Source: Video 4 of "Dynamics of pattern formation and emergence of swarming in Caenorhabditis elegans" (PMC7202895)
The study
The authors film C. elegans nematodes on agar plates with bacterial food, alone or in crowds of thousands, while controlling the oxygen in the surrounding air, and combine this with a mathematical model of worm density and oxygen.

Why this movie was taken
It is part of the measurement of how the speed of individual animals depends on ambient oxygen. The animals are npr-1 mutants, a strain known to aggregate on food, unlike the laboratory strain N2. To minimise contact between animals, isolated bacterial slots were used; the nine round outlined areas in the single view are presumably these slots. Worms appear as small dark curved lines; there is no fluorescent marker. In the paper's oxygen experiments, plates sit in a plexiglass chamber supplied with a controlled oxygen/nitrogen mixture. The green label at top right gives the oxygen level in percent (21% in the first frame, 1% in the last). No clock or scale bar is visible in these frames, and the frame interval is not stated.

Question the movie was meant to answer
Does the movement of individual npr-1 worms on bacteria depend on the ambient oxygen level, and if so, how?

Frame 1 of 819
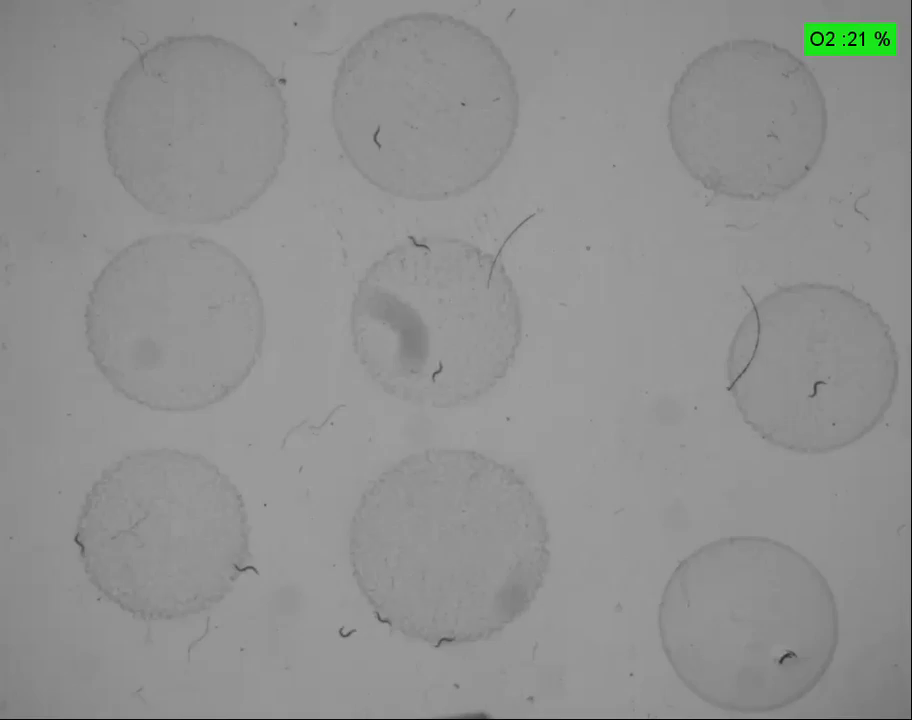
Each slot is a small lawn of bacteria, which feeds the worms and also consumes oxygen, and nine npr-1 animals are spread over these lawns, mostly singly, with one on the bare agar beside the lower-middle lawn. A worm crawls by passing bends along its body: motor neurons contract the muscles on one side while relaxing those on the other. From other work, oxygen tunes this circuit through the URX, AQR and PQR neurons, where soluble guanylate cyclases respond to rising oxygen, raise cGMP and open cation channels. BAG neurons respond to falling oxygen. In N2, the neuropeptide receptor NPR-1 damps the RMG hub neuron linked to URX, so food largely overrides the oxygen signal. Without NPR-1, the animals stay aroused on food in 21% oxygen [PMC4440410] and typically slow at intermediate levels. Lowering the ambient oxygen tests this while sparse animals limit the influence of neighbours.

The system is now at 21%, where the high-oxygen sensors should be active. Most worms hold the S-shaped or curved postures of crawlers, but one frame cannot show their speed. Several lie at lawn borders, where bacteria are often thicker and local oxygen probably lower, although they could equally be entering or leaving. A thicker, darker object in the lower-right lawn may be a worm or debris; whether it is alive cannot be told from one frame.

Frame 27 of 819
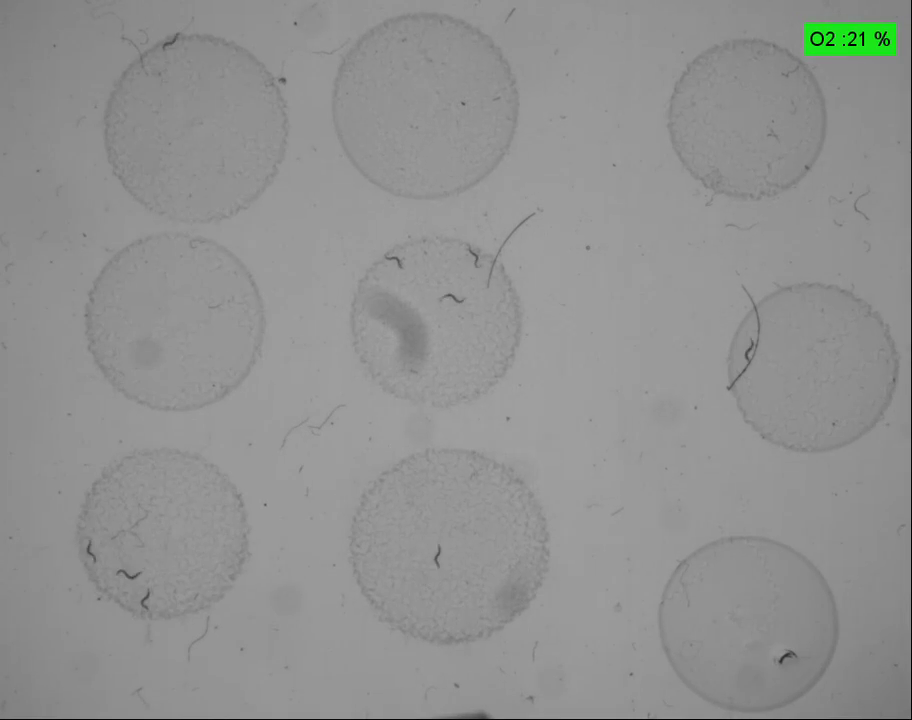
At a steady 21% oxygen, the npr-1 worms stay in sustained roaming, advancing on average about half a body length per movie frame. One animal in the middle-right lawn crawls from the centre to the border, then follows it through most of a circuit, while others cross bare agar and turn up in different lawns. This fits the persistent arousal expected when URX-type sensors drive RMG without NPR-1's brake, though neuronal activity is not visible. Border-following probably reflects thicker food or lower local oxygen. In the central lawn two animals meet closely and then separate, and two in the lower-left lawn stay close along the border for a while before moving apart, so contact here does not lead to lasting clustering.

Most lawns become more coarsely textured within the same few frames, including the upper-right one, which no worm has yet entered. Crawling therefore cannot be the only cause; drying of the bacterial film, or image compression in the first frames, is at least as likely.

The dark object in the lower-right lawn keeps the same place and posture throughout, so it is probably a dead or immobile worm, or debris, and should not count as a slow crawler.

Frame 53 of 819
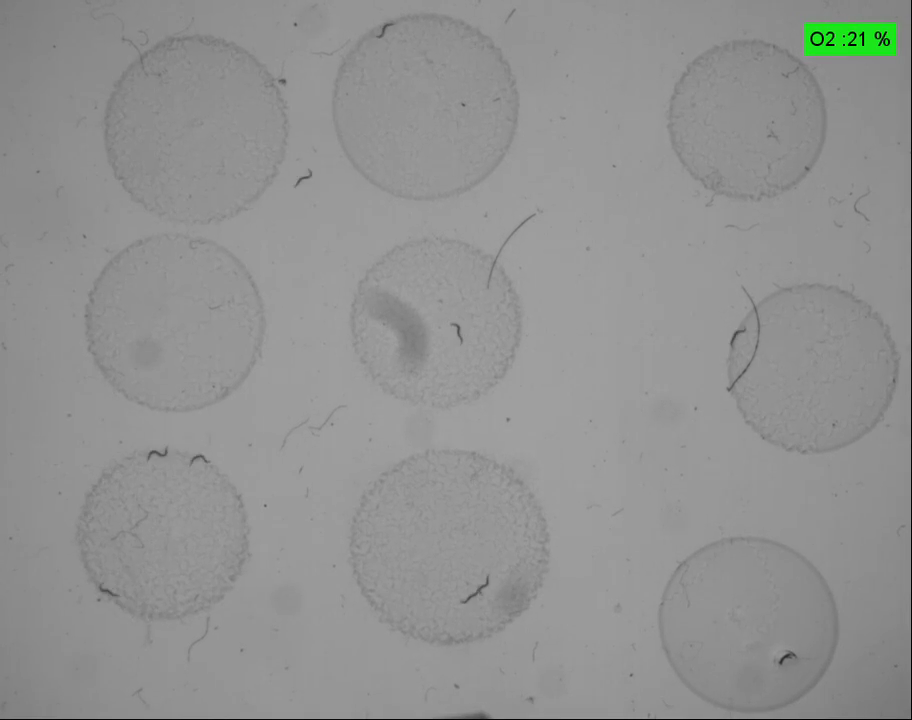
At constant 21% oxygen, most npr-1 animals keep roaming, but one now stays almost in place. In the central lawn two worms touch and separate; one crawls out across bare agar and apparently reaches the lawn below, while the other remains near the centre with only small changes in posture. Because ambient oxygen is unchanged, this probably reflects a brief switch in behavioural state, local food conditions or an effect of the contact. It qualifies the earlier picture of uniform sustained roaming: speed must be averaged over animals and time.

The middle-right worm leaves its lawn, then returns and resumes its border path. Other work shows that losing food cues promotes reversals and turns, which probably explains this return, though the turn itself is not resolved. Another animal travels from the central lawn into the upper-middle one, so leaving does not always end in return. In the lower-middle lawn, the newcomer and resident now appear to touch; whether they will stay together is not yet clear.

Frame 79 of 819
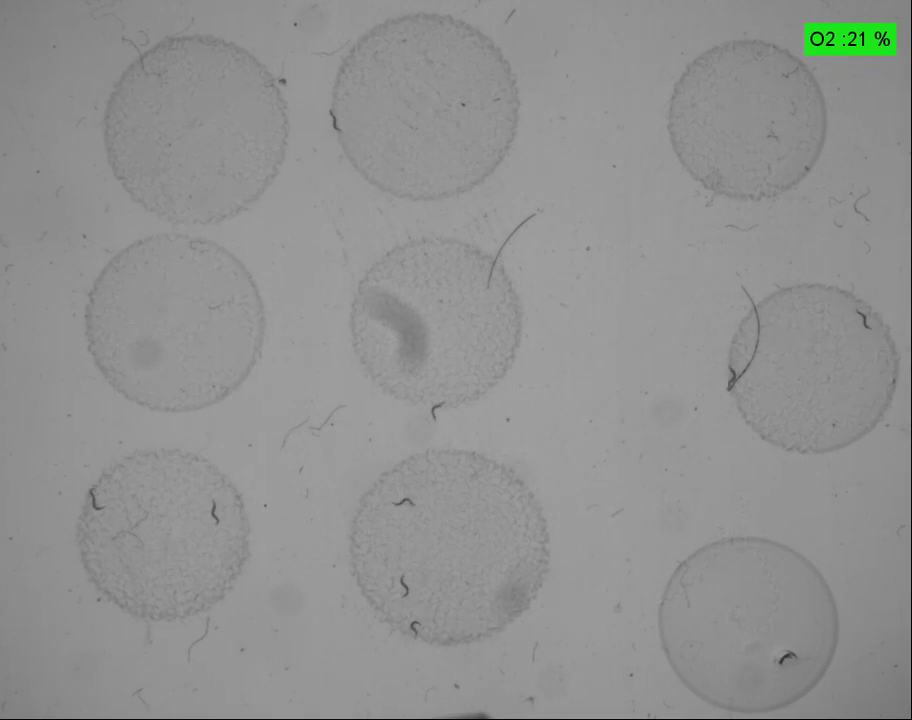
At a steady 21% oxygen, the npr-1 worms keep roaming, and contacts still do not hold them together. The pair in the lower-middle lawn separates, and animals in the lower-left lawn meet twice at the border and part each time. One of these then crosses bare agar into the lower-middle lawn. The central worm that had stayed nearly still runs to the border in a few frames, then creeps along it for the rest of the interval and begins to edge out. It shows a short burst between two slow spells, so an animal can alternate between active and slow states at constant oxygen.

In the upper-middle lawn, one animal makes most of a circuit along the edge while another leaves and apparently reaches the middle-right lawn. A worm at the lower-middle lawn's edge curls tightly, then continues along the border, probably a deep reorienting turn, perhaps triggered by losing food cues.

The upper-middle border roughens along this patrolled edge, and the lower-right lawn, with only the immobile object, stays smooth. However, the upper-right lawn, still unvisited, also grows a net-like texture. Crawling may carve the border locally, but it is not shown to be what reshapes the lawns.

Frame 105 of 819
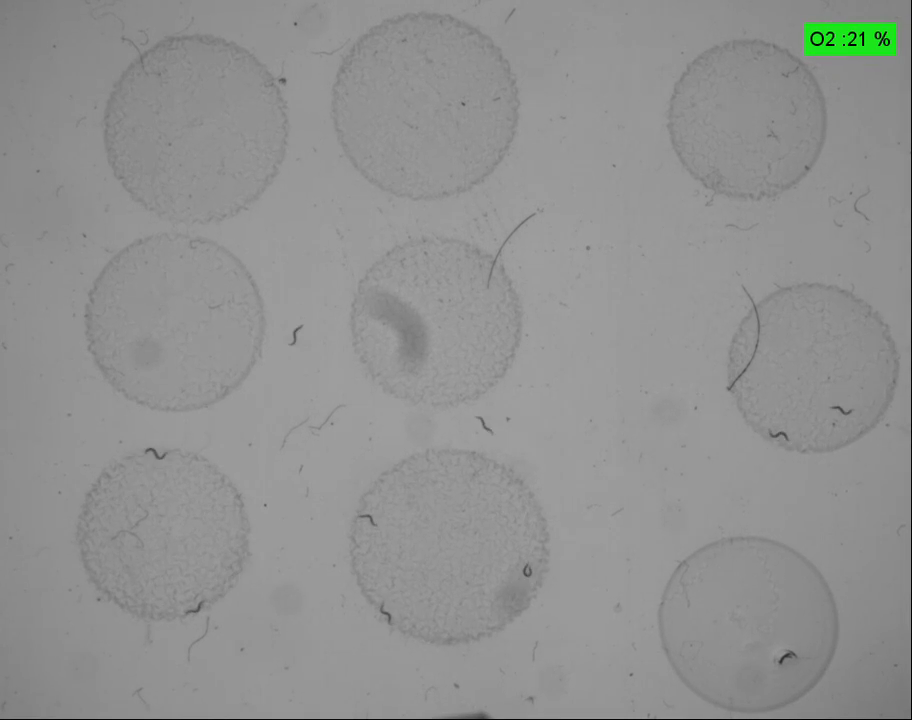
At an unchanged 21% oxygen, the npr-1 worms show a wide spread of speeds. The animal leaving the central lawn crosses bare agar and apparently enters the lower-middle lawn, while the upper-middle patroller cuts through its lawn and ends up crossing the agar beside the central one. Meanwhile one worm in the lower-middle lawn creeps to the border and then holds almost the same place, and another in the lower-left lawn advances only slowly along its edge.

Both slow animals sit at borders, which fits a guess that thick, respiring bacteria lower the oxygen they sense locally. However, other worms follow borders quickly, so a spontaneous dwelling state is equally possible.

In the lower-left lawn a worm curls tightly and then heads another way, as expected of an omega turn, in which a deep bend reorients the body. A second such curl forms in the lower-middle lawn after two animals came close; one of them apparently crawled away, so proximity again produced no cluster.

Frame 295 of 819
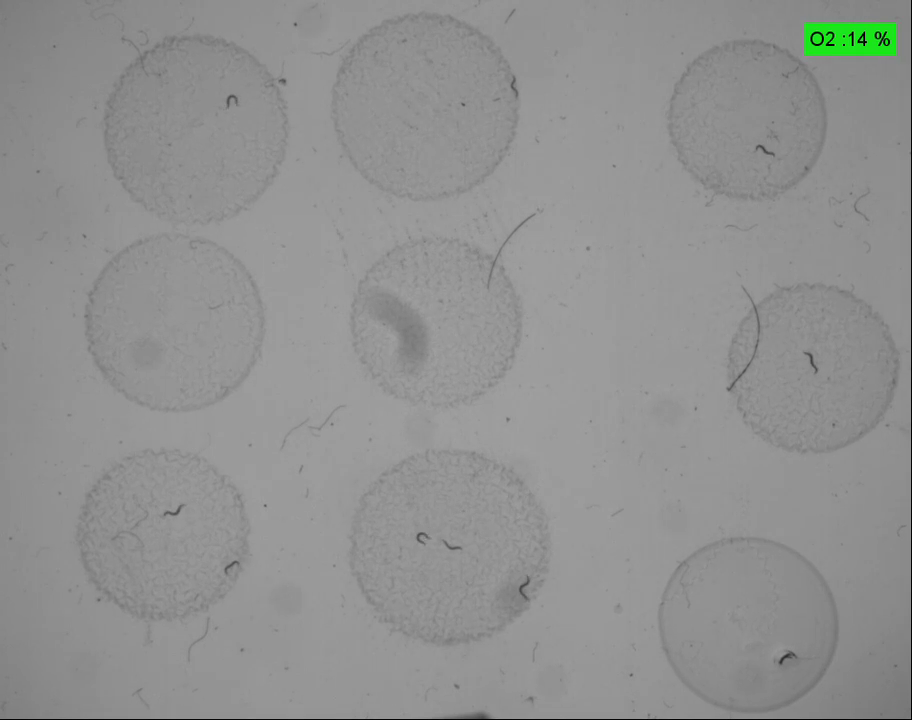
As ambient oxygen falls from 21% to 17%, the npr-1 worms switch from roaming to dwelling, and at 14% they settle further. The change comes with a delay: early in the 17% period worms still crawl at their 21% pace and several cross bare agar, but within roughly 40 frames of the step mean travel falls from about one body length per two frames to about a fifth of that, and to about a tenth at 14%. The lag could be oxygen equilibrating in chamber and agar, or slow downstream neuromodulation. After it, one worm still goes from the central lawn to the upper-middle one, then lingers at its border.

All nine mobile animals now sit on food. Worms in the middle-right, lower-left and lower-middle lawns hold almost the same place while changing posture, so they are bending without much net progress, not paralysed. The upper-right animal lingers at its border, then at 14% crawls along it and turns inward; in the lower-middle lawn, a border worm moves in and pauses near a dweller, without evident clumping.

Probably URX, AQR and PQR lose part of their tonic drive, quieting RMG so that food can hold the animals. Other work shows that food leaving arises from roaming and is suppressed in dwelling [PMC10752585], which fits the end of agar crossings. Several dwell mid-lawn, which weakens the idea that slowness needs a thick, oxygen-poor border. Settling with time could also contribute, since slow spells began at 21%.

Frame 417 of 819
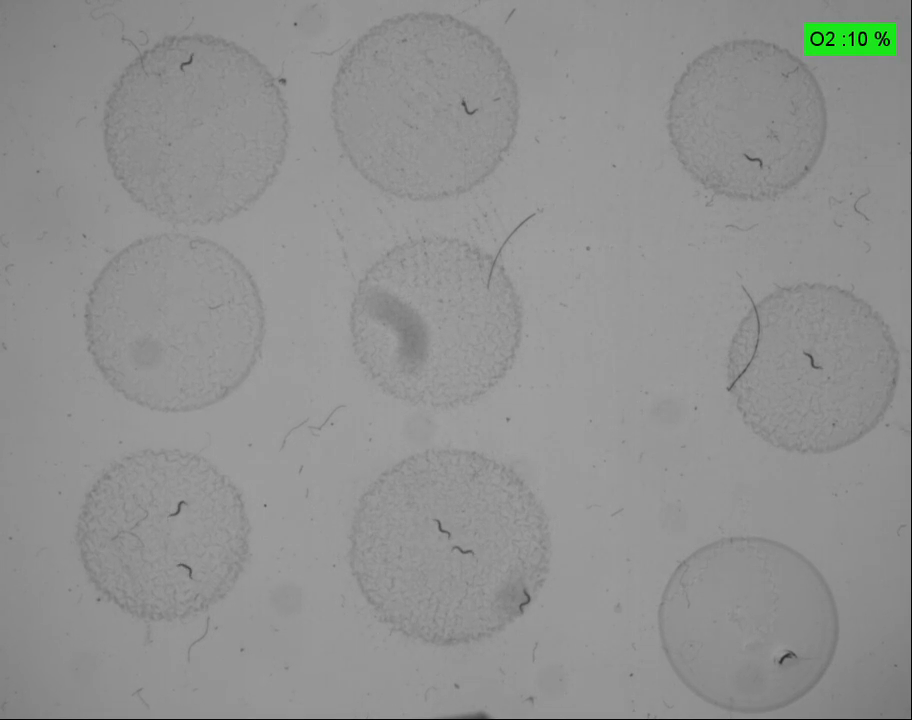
The npr-1 worms remain in the dwelling state as ambient oxygen steps from 14% to 10%, and their mean travel per frame does not drop further, so the slowing was already complete by 14%. All nine mobile animals stay on food and none crosses bare agar. The middle-right and upper-right worms stay almost in place while their posture changes. The upper-left one makes a slow relocation at 14%, moving out to its border and along it by about two and a half body lengths, and then lingers at 10%. Other work puts 10% within the preferred 5–12% range of C. elegans [PMC13032140] and finds that respiration holds up well below it, so the slowing probably reflects weak URX-type drive rather than energy shortage. Time on food remains a possible contributor.

Around the step to 10%, the worms at the upper-middle and lower-left borders move inward and then linger. The border may have lost its appeal as a low-oxygen refuge, but the upper-middle animal had begun to travel before the step, and a third worm stays at its edge.

In the lower-middle lawn, two dwellers remain about a body length apart without clumping. Slow movement prolongs proximity, but it does not by itself hold worms together: in the authors' movie of npr-1 crowds, animals stay dispersed at 7% and clump at 21%.

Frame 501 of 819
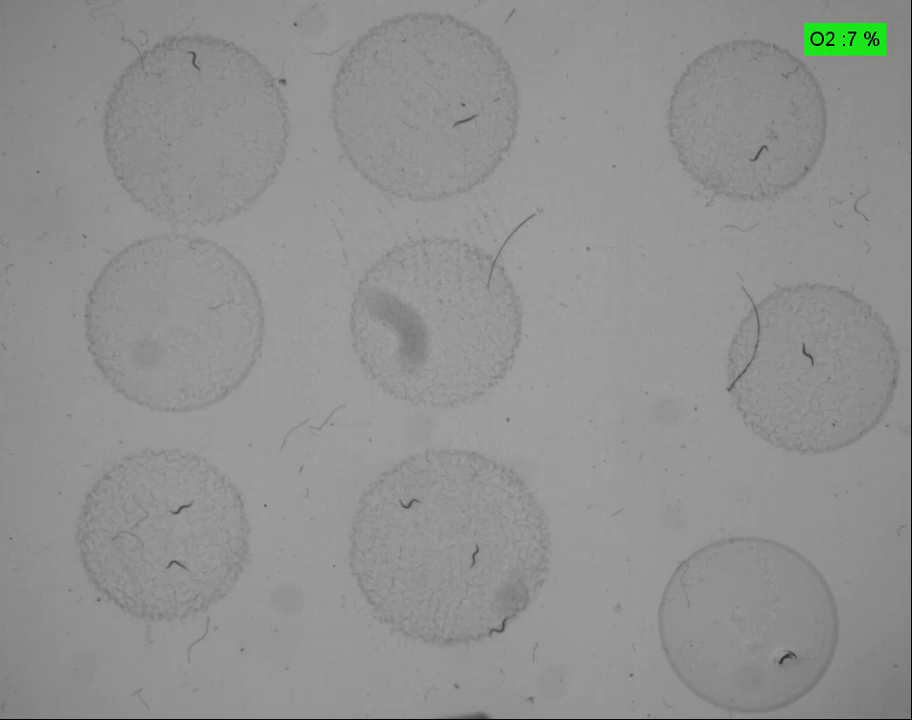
The npr-1 worms stay in dwelling throughout the 10% period and show no clear change as the setting reaches 7%, which is too recent to judge. All nine mobile animals remain on food. Those in the upper-right, middle-right and lower-left lawns shift by only about a body length or less while changing heading, so their motor circuit still bends and reorients the body but yields little travel. In other work, frequent reversals and turns mark dwelling, which probably explains this, though individual reversals are not resolved here.

The two lower-middle dwellers drift to about three body lengths apart. Slow movement prolonged their proximity but did not hold them together, so a lone pair shows no lasting attraction.

The third worm there holds its border site through almost all of the interval, then slides about one and a half body lengths along the edge just as the label turns from 10% to 7%. Only a small fraction of that shift precedes the change, so an effect of the step cannot be ruled out from timing alone. However, no other animal moves off at the same moment, which makes a spontaneous change of state or local food conditions more likely.

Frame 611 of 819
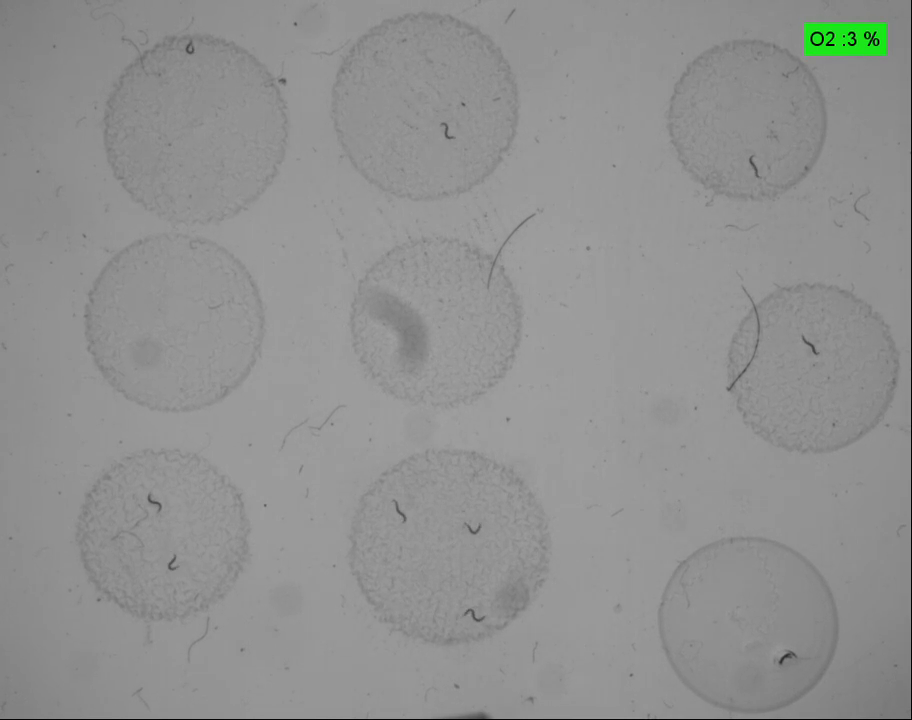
The npr-1 worms keep dwelling through 7%, and the recent step to 3% has not yet released roaming. All nine mobile animals remain on food. Most change heading repeatedly but finish within about a body length or so of where they began, so muscle and motor circuits still work while bends yield little net travel. The upper-left animal bends into a tight loop without leaving its border site.

The lower-middle worm that had set off along the edge turns inward during 7% and then lingers, so its move was a short bout rather than a return to roaming. A neighbour holds its place through 7%, then shifts about half a body length under 3%; one such move cannot establish an oxygen response.

URX-type drive is probably weak already, leaving little to withdraw. In other work, a drop to about 1% evokes turning and then fast escape by a route that needs neither the URX-type nor the BAG oxygen sensors [PMC9249223]. Continued dwelling here suggests that the local level is not yet aversive, has not equilibrated in the agar, or is outweighed by food.

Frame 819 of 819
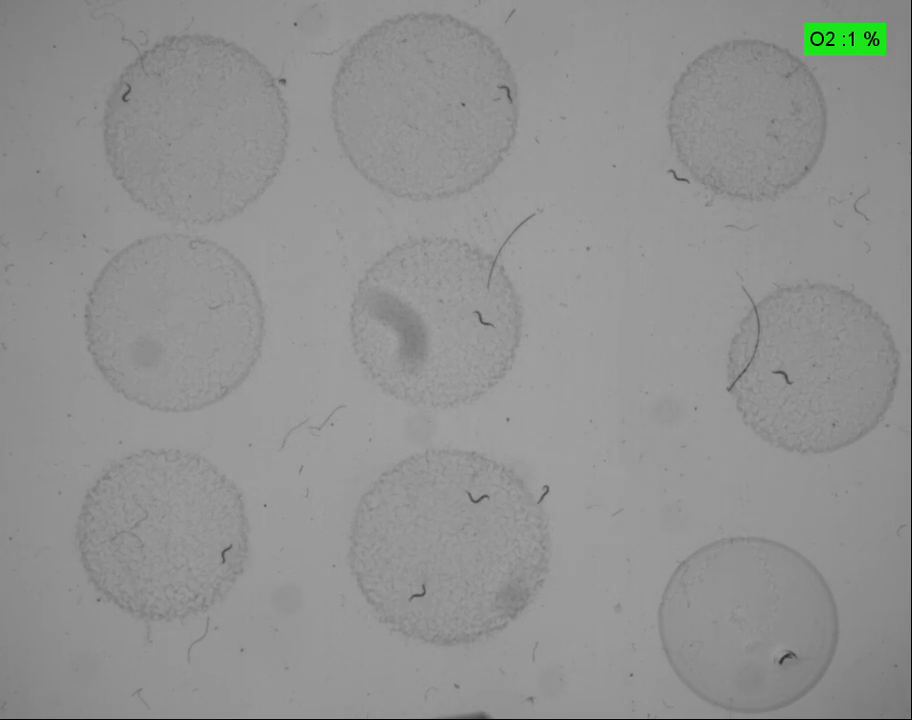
The npr-1 worms switch back from dwelling to roaming, and the return begins during 3% and is completed at 1%. About 50 frames after the step to 3%, the upper-right animal and both lower-left ones start sweeping across their lawns, while the middle-right and upper-middle worms still make little progress and no animal leaves food. Mean travel is already about three times the dwelling level late in 3%. At 1% the remaining worms follow, and travel regains about one body length per two frames, as at 21%. The stagger suggests different individual thresholds or gradual equilibration in the agar.

Worms then leave food. The upper-middle animal steps off, curls on bare agar and returns; one from the lower-left lawn crosses the long-empty middle-left lawn and goes on to the central one; the upper-right animal ends just outside its food. Tight curls accompany some reorientations, and side-by-side pairs soon part.

High-oxygen drive through URX should be minimal, so this is probably a different arousal. Other work finds that npr-1 worms dropped to 1% first turn more and then run persistently, without needing URX-type neurons, BAG or RMG [PMC9249223]. Respiring bacteria should make the lawns more hypoxic still, which would favour leaving, and muscles evidently retain enough ATP for vigorous crawling.

Movement therefore depends on oxygen non-monotonically: roaming at 21%, dwelling at intermediate levels, and roaming again from 3% to 1%. The return weakens settling as a full explanation for the earlier slowing, but food depletion and elapsed time are not excluded in a single descending series.

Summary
In other work, URX-type neurons sense high oxygen and drive the hub neuron RMG [PMC4440410]. Without NPR-1's brake, this keeps worms aroused even on food. Behaviour here fits that circuit, although neuronal activity is not visible. At 21% (frames 1–133), most worms roamed at about one body length per two frames, followed lawn borders and crossed bare agar, with slow spells in some. Roaming continued briefly after the step to 17%, then collapsed to about a fifth of that speed (by about frame 175) and to a tenth at 14%: all nine mobile animals sat on food, still bending and reorienting but making little progress. This dwelling level held unchanged through 10% and 7% and into early 3%. The kymograph shows the middle-right worm holding nearly one place from about frame 240 to 555, making small relocations, then leaving the sampled line near frame 725. Speed began to recover during 3% (from about frame 640) in three animals, and at 1% all resumed roaming at their 21% pace and several left food. Escape from about 1% oxygen needs neither URX-type neurons, BAG nor RMG in other work [PMC9249223], so the two fast states probably have different causes. Contacts were brief and formed no lasting clusters. The frame interval is unknown.

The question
Yes: movement of npr-1 worms on bacteria appears to depend on ambient oxygen, non-monotonically. They roam at 21%, slow about tenfold between 14% and 7%, and roam again from late 3% to 1%. The return of movement argues against settling alone as the cause of slowing. The movie answers the question partly: the pattern is clear, but speeds can be given only per frame, only nine mobile animals were followed, and one descending series ties oxygen to elapsed time and food depletion. Both speed changes lag the label by tens of frames, and agar and respiring bacteria may make the sensed oxygen differ from it, so exact thresholds are uncertain. N2 is absent, so the role of npr-1 is not tested.

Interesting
Worms on food were near lawn borders in about two thirds of sightings at 21%, about an eighth at 10% and 7%, and nearly half again late in 1%. Thick borders may be low-oxygen refuges at 21%, but such a refuge should be avoided at 1%, so border-following may simply accompany fast crawling. Confidence is moderate for the pattern and low for the cause, because dwellers sample few independent places. Oxygen microsensors and lawns of respiration-deficient bacteria would test this.

Recovery was staggered: the upper-right and lower-left worms roamed during 3%, while the middle-right and upper-middle ones waited for 1%. Thresholds may differ between animals, or lawns may reach different local oxygen. Confidence is high for the sequence and low for the cause. Repeated descending and ascending steps with local oxygen readings, moving the same animals between lawns, would separate these.

Most lawns became coarsely textured early on, including the upper-right one before any worm entered, while the lower-right lawn stayed smooth. Crawling may carve borders, but drying and image compression probably contribute, so redistribution of bacteria by single worms is not shown. Confidence is low. Fluorescent bacteria on lawns with and without worms, under equal drying, would test this.

